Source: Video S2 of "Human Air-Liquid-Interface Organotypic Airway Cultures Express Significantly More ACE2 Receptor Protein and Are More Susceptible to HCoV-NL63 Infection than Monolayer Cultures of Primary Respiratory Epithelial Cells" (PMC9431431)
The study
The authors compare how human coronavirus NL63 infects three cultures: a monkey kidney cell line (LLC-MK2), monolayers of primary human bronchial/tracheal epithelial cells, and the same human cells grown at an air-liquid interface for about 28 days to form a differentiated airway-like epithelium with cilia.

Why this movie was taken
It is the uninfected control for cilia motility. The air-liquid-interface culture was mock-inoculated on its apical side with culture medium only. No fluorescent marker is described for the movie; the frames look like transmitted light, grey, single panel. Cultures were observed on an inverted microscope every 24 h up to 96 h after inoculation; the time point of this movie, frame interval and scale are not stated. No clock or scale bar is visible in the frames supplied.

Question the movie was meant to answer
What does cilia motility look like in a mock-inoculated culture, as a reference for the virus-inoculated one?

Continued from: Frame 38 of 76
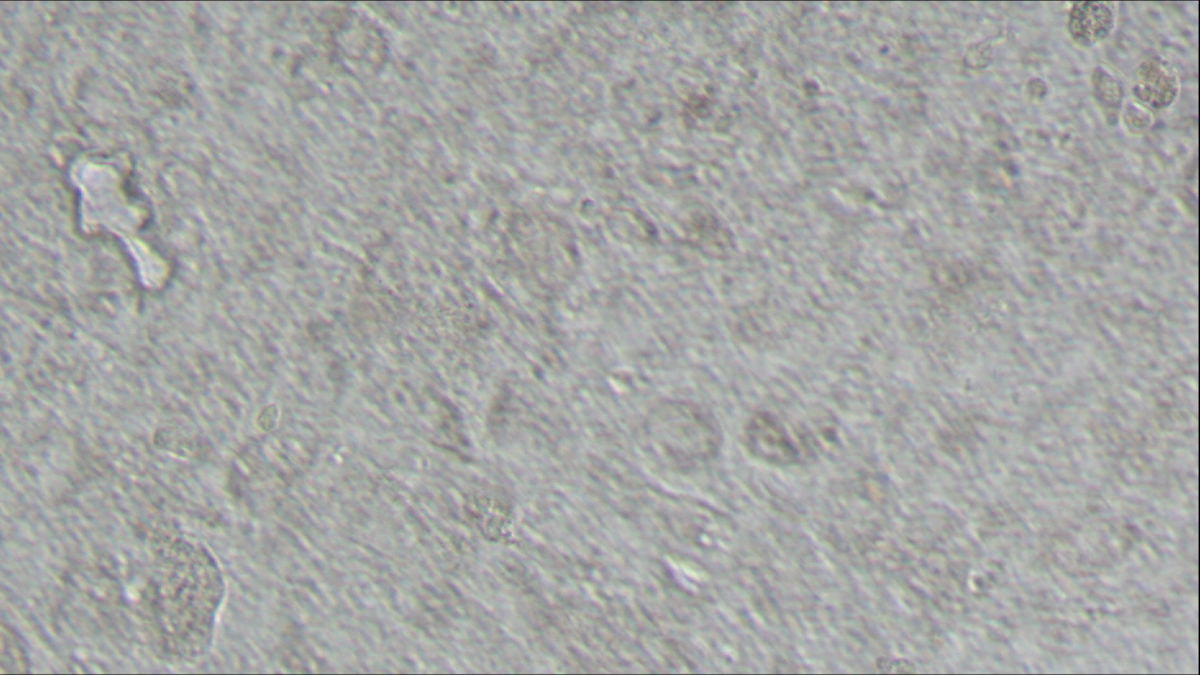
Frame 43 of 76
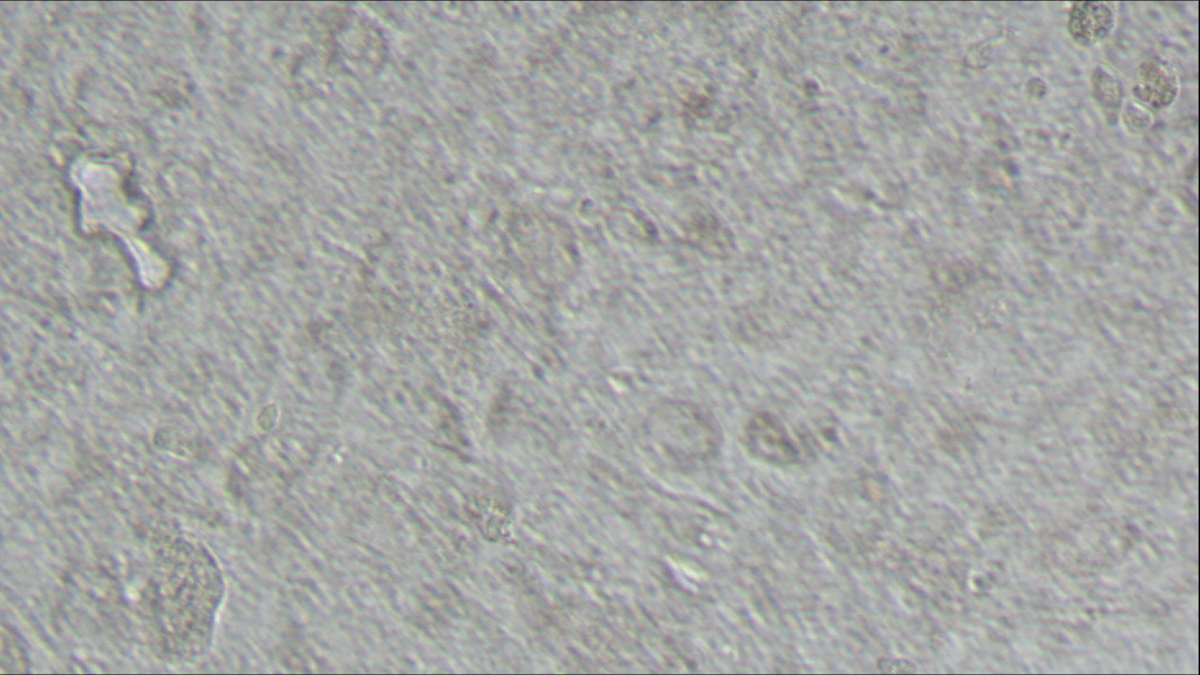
The groups of cilia clearly run at different paces in this stretch. The lone cell-sized patch completes about one cycle, reversing near frames 39 to 41 and returning by frame 43, while one patch in the region of the lobed area gets through only about half of its cycle. The rounded granular cells, the paired dark features and the clustered granular body stay in register, so these differences arise in the ciliary layer and not from movement of the sheet.

Different rhythms in different islands suggest that fluid coupling is too weak across the quiet cells between them to bring them into step. The apparent rhythms need care, however: airway cilia commonly beat about ten or more times per second, and a recording with too few images per beat makes a fast beat look slow. The presence of beating is therefore firm, but the true rate is not.

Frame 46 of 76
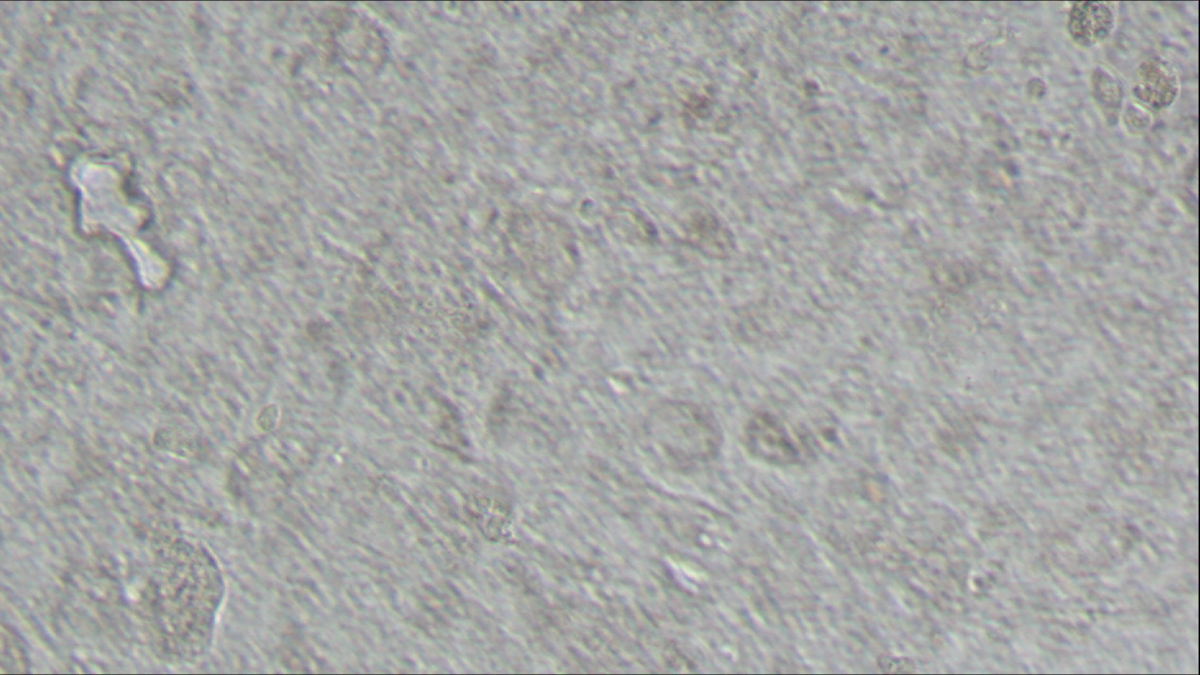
The outer patch beyond the clustered granular body starts another ciliary cycle, its oblique band kinking and darkening from frame 45, again about twelve frames after the last time. The lone cell-sized patch swings to its opposite pattern by frame 46. The grains of the speckled patch rearrange while the dark streak beside them stays fixed, and the change is well above that of the quiet sheet, as expected for cilia bending above a stationary cell.

The rounded granular cells, the paired dark features, the clustered granular body and the bright lobed patch keep their places, so the cells stay anchored and nothing is carried over them. The regular return of the same shape in the outer patch is the closest this movie comes to showing a stroke, because the repeating form can be recognised even though the shafts cannot.

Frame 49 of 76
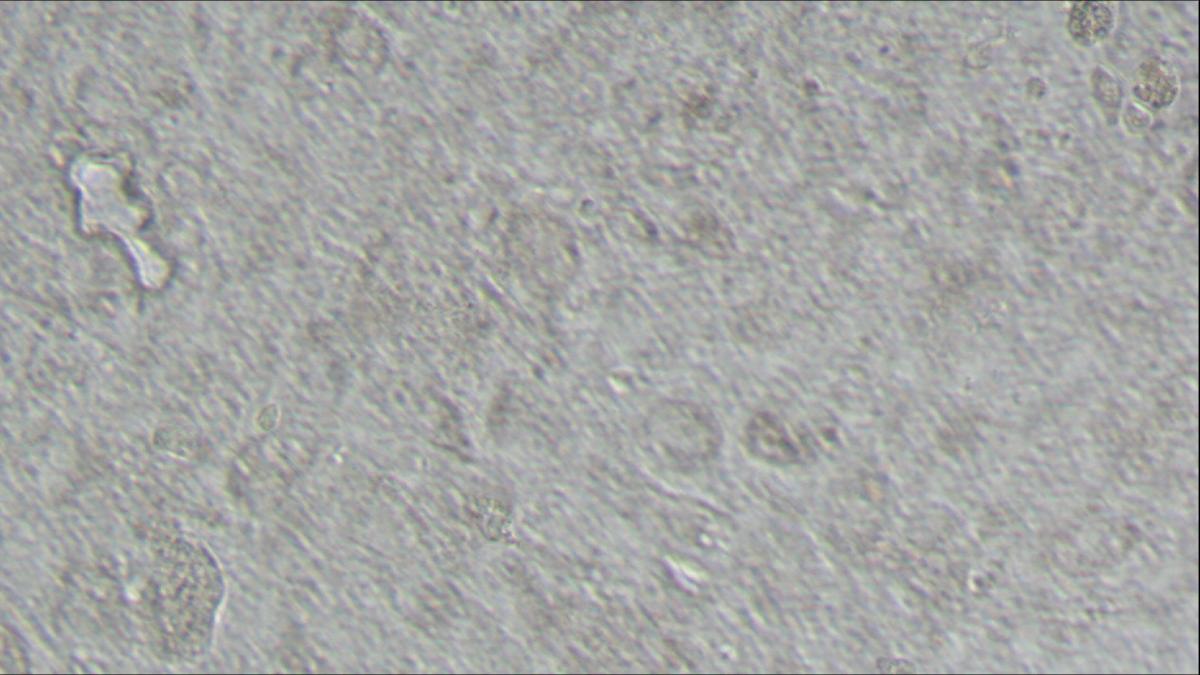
The ciliary patches continue to cycle out of step. The outer patch beyond the clustered granular body relaxes from its kinked form by frame 49, while the lone cell-sized patch swings to its opposite pattern. The dots of the speckled patch rearrange within a fixed outline as the dark streak beside them holds still.

The viewing geometry probably explains why this beating looks like shuffling dots. On an inverted microscope the sheet is seen face-on through its support, so a ciliated cell should appear as a cluster of dots, its cilia nearly end-on, and bending should move the dots sideways within the cell's outline. The patches fit that picture in size too: the smaller ones are about as wide as one rounded granular cell. The rounded granular cells, the paired dark features, the clustered granular body and the bright lobed patch stay put throughout.

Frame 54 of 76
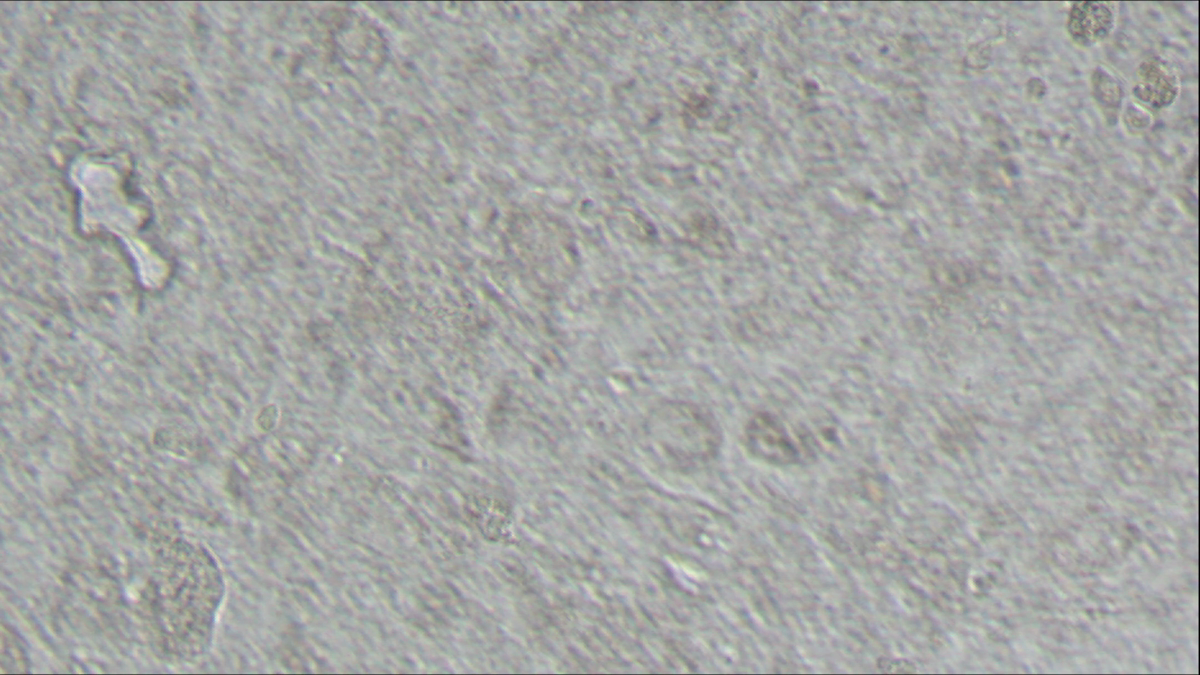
Beating goes on in the speckled patch and the other ciliated islands. The row of dark points in the speckled patch breaks up and regroups while the streak beside it stays fixed, and the lone cell-sized patch turns to its opposite pattern by frame 53. A patch nearer the rounded granular cells also reverses, more slowly.

Uneven video compression is a poor explanation for this. The large granular cell and the lobed patch have stronger texture than most of the ciliary patches, yet they vary no more than the blank sheet, whereas the patches vary two to four times as much. The movement stays inside each island, with no wave passing into the quiet cells between, so coordination across the sheet is not seen. The rounded granular cells, the paired dark features and the clustered granular body keep their places, and nothing is seen being carried over them.

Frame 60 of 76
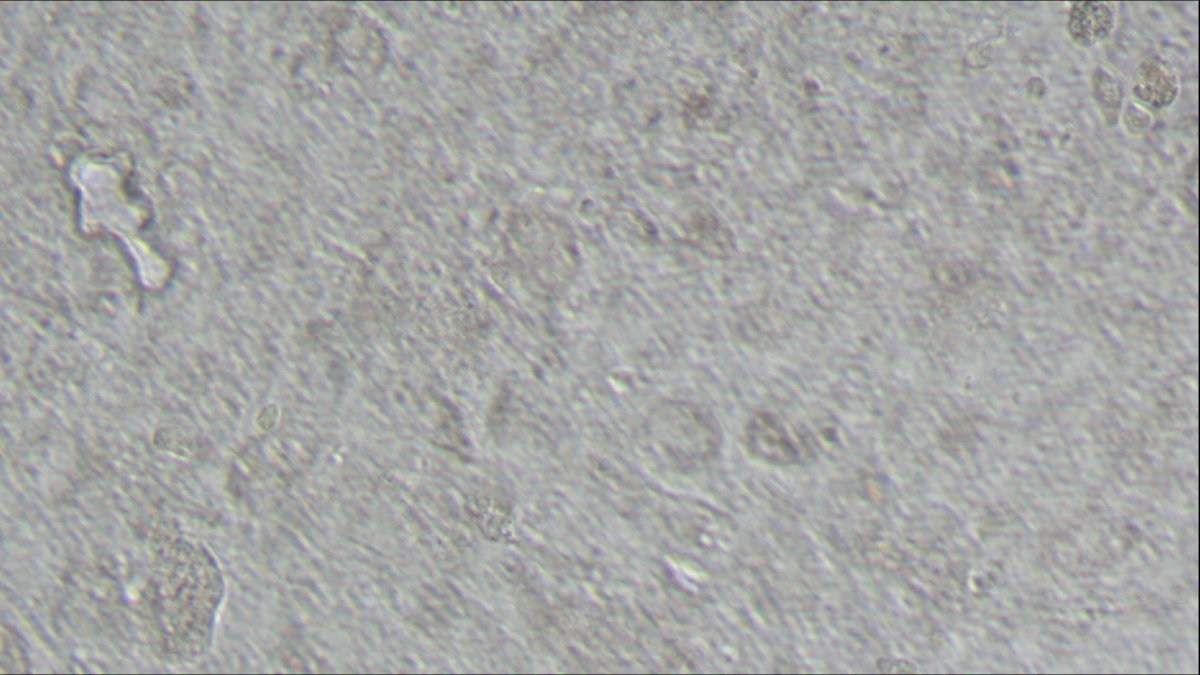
The outer patch beyond the clustered granular body passes through its kinked form once more, strongest near frame 58, which keeps its repeat at about twelve frames. The lone cell-sized patch goes through most of a shorter cycle in the same stretch. The dots of the speckled patch rearrange beside a streak that holds still, and the rounded granular cells, the paired dark features and the bright lobed patch stay in register, so the cells remain anchored.

Temperature would matter for reading these rhythms. In mouse trachea, cooling from 37 °C to room temperature slows the beat from about 18 to 13 per second without stopping it (PMC4199259). A culture taken from the incubator to an unheated stage could therefore beat below its normal rate. The stage temperature is not stated here, so even a known frame rate would give a rate for this recording only.

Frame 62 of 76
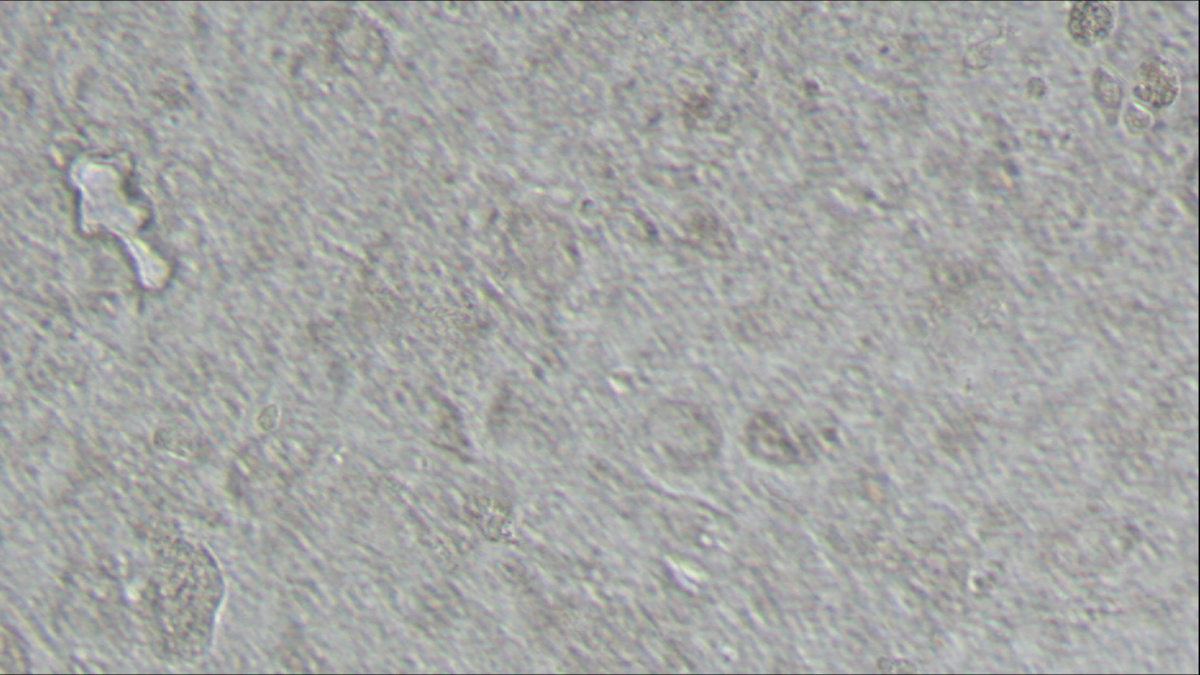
The cilia of the outer patch finish their active phase, and its kinked band straightens by frame 62, while the lone cell-sized patch flips to its opposite pattern between frames 61 and 62. The dots of the speckled patch and the grain beside the clustered body also rearrange, each about two to three times as much as the quiet sheet. These are separate ciliated areas changing together in time but not in the same way, as expected of cilia on different cells beating out of step.

The rounded granular cells, the paired dark features, the clustered granular body and the bright lobed patch stay in register, so the cells remain anchored and nothing is seen being carried over them. Two intervals show part of a cycle only, but each part fits the repeats already seen in the same patches.

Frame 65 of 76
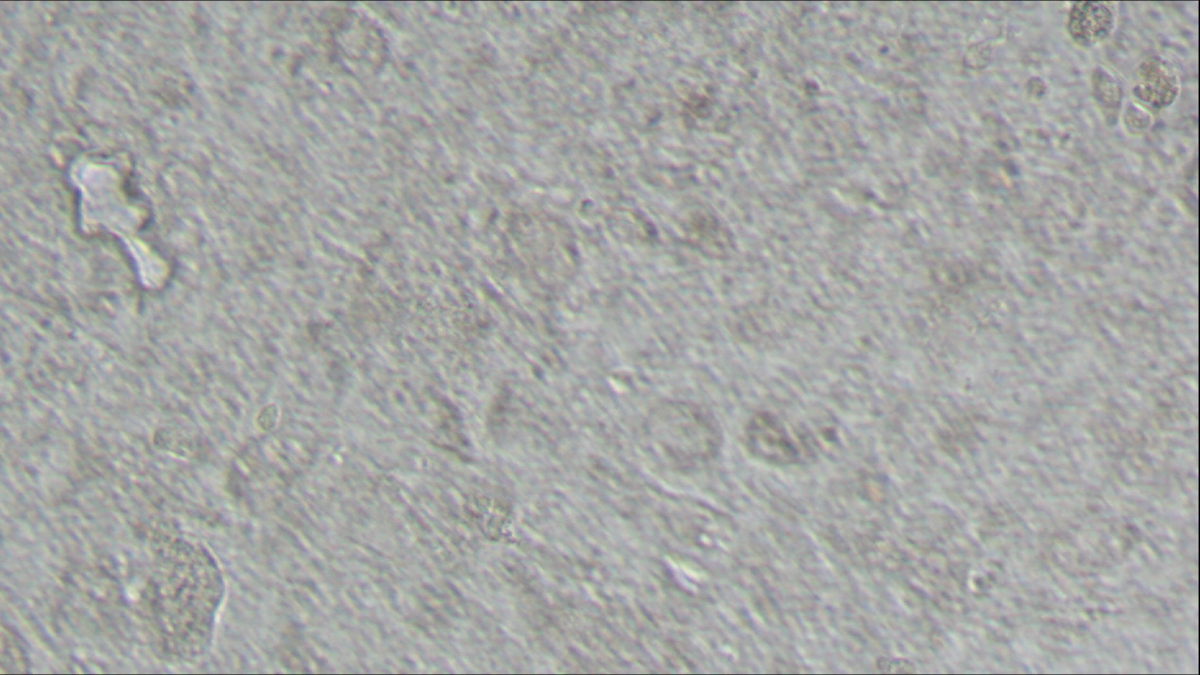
The ciliary patches are again in different phases. The outer patch beyond the clustered granular body rests in its straight form and changes little, while the lone cell-sized patch reverses at the end of the stretch and the patch nearest the lobed area stays near one extreme of its cycle. The fine dots of the speckled patch and those beside the clustered body rearrange independently of each other.

A focus shift or a change in image quality should alter these places together, so their mismatch points to local sources, namely cilia on separate cells. The rounded granular cells, the paired dark features, the clustered granular body and the bright lobed patch stay in register, so the cells remain anchored and nothing is seen being carried over them. The culture provides a reference for the presence and patchiness of beating as well as for sheet integrity, but not for beat rate.

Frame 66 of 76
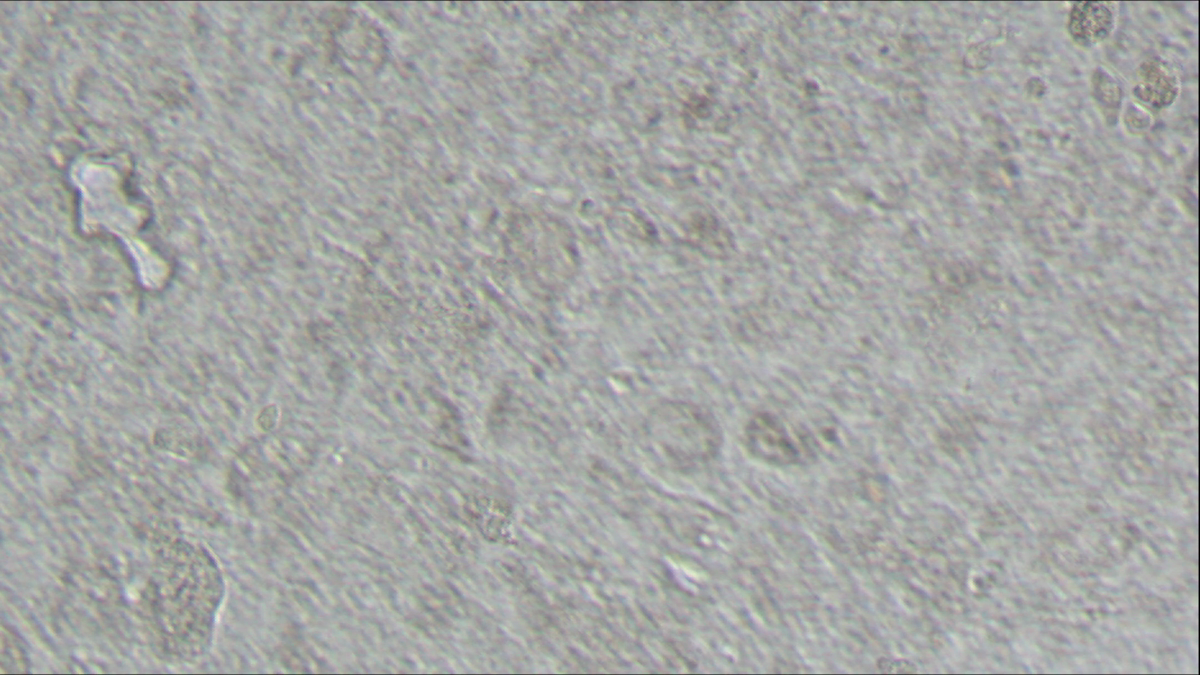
Even this single interval catches ciliary movement. The speckled patch and the patch nearest the lobed area both swing to roughly the opposite pattern, while the outer patch beyond the clustered granular body and a slower patch elsewhere keep much of theirs. A loss of sharpness in the whole image would not reverse some patches and spare others, so the difference probably lies in where each group of cilia is in its cycle.

The streak beside the speckled patch, the rounded granular cells, the paired dark features and the bright lobed patch stay in register, so the cells remain anchored and nothing is seen being carried over them. One interval cannot show a stroke out and back, but it shows how much can change between successive images. In these patches the recording takes only a few images per apparent cycle, which is why the true beat rate could be higher than it looks.

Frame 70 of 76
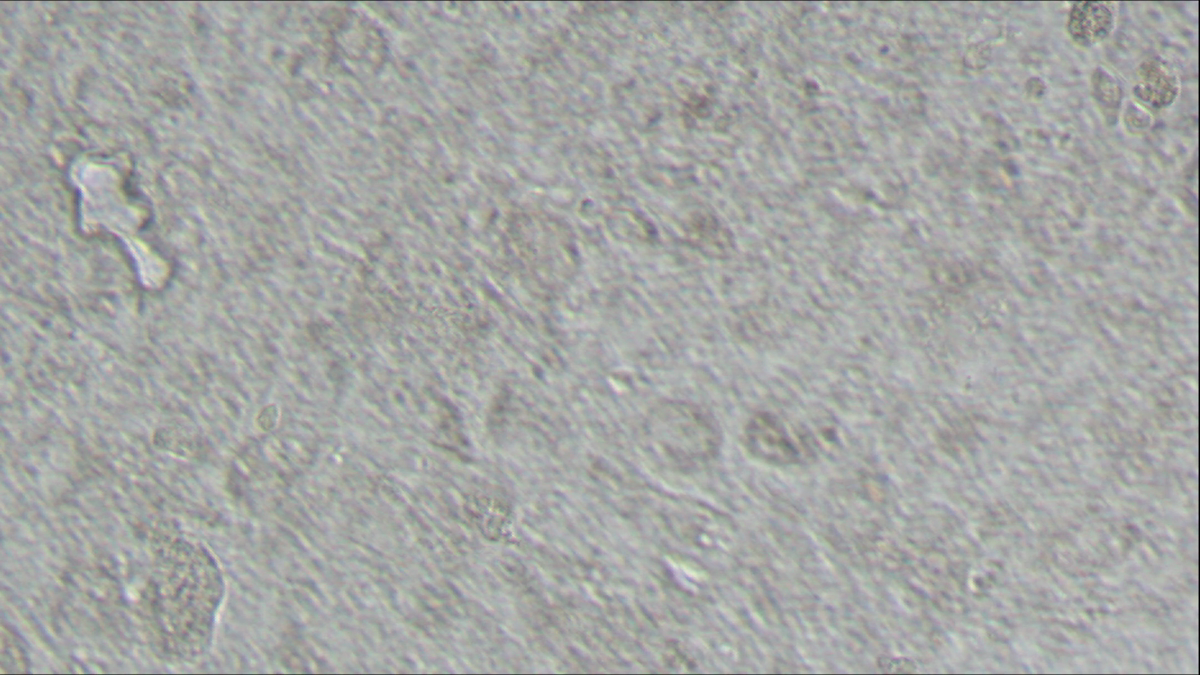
The speckled patch leaves its pattern and returns to it within these four intervals, while the outer patch beyond the clustered granular body kinks and darkens again at frames 69 to 70, about twelve frames after the last time. The lone cell-sized patch swings to its opposite pattern by frame 69. Fixed mucin granules or short non-motile microvilli could give a fine speckle, but they would not reverse and return repeatedly, so motile cilia bending about fixed bases are the better reading of the speckled patch.

The rounded granular cells, the paired dark features, the clustered granular body and the bright lobed patch stay in register, so the cells remain anchored and nothing is seen being carried along. Beating that moves nothing visible is not a contradiction: small islands of cilia may only stir clear fluid locally, or the bodies may be attached.

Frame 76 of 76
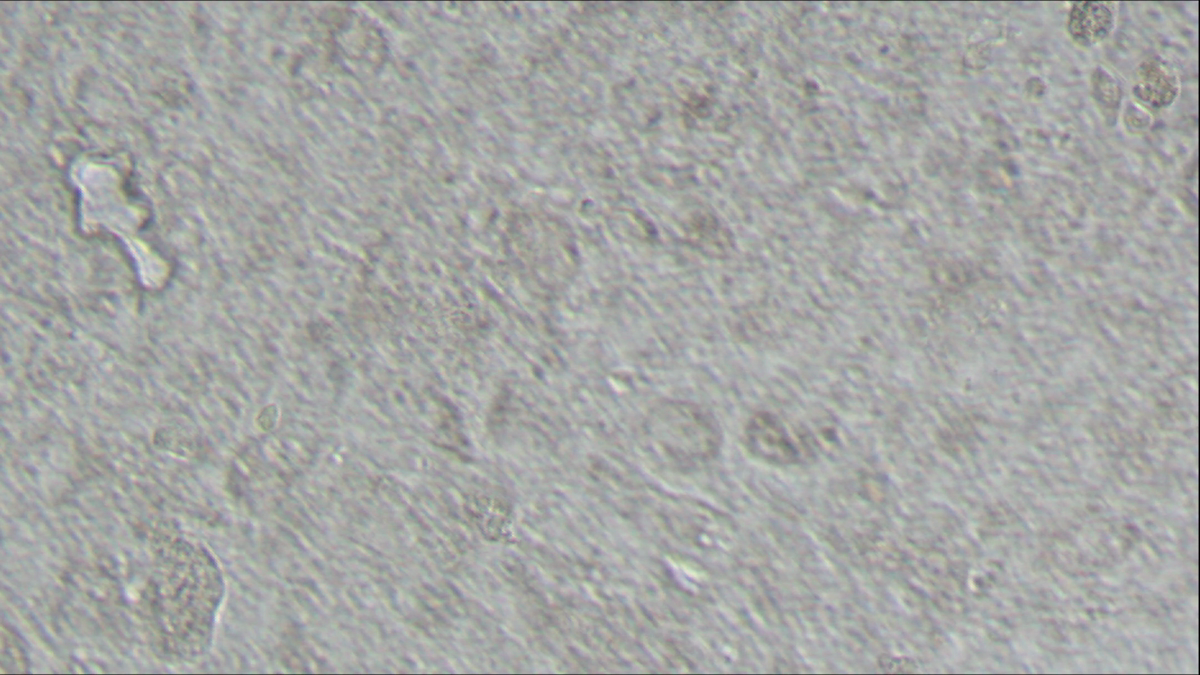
The cilia are still beating as the movie ends. The outer patch beyond the clustered granular body relaxes from its kinked form, the lone cell-sized patch reverses and returns within the last six intervals, and the speckled patch keeps rearranging beside its fixed streak. The large rounded cells, the paired dark features and the bright lobed patch stay in register, so no cells are seen detaching or being carried along.

Across the movie, about twenty islands, together roughly 8% of the field, stay active from beginning to end. The lone patch repeats every six to seven frames and the outer patch about every twelve, so the islands do not share one rhythm. The uninfected culture therefore shows a stable sheet with persistent, patchy ciliary beating, without visible coordination between islands or mucus transport. A known frame rate would be needed to turn these cycles into beats per second. A virus-inoculated culture lacking such patches under matched conditions would be a real difference, whereas a patchy one would not.

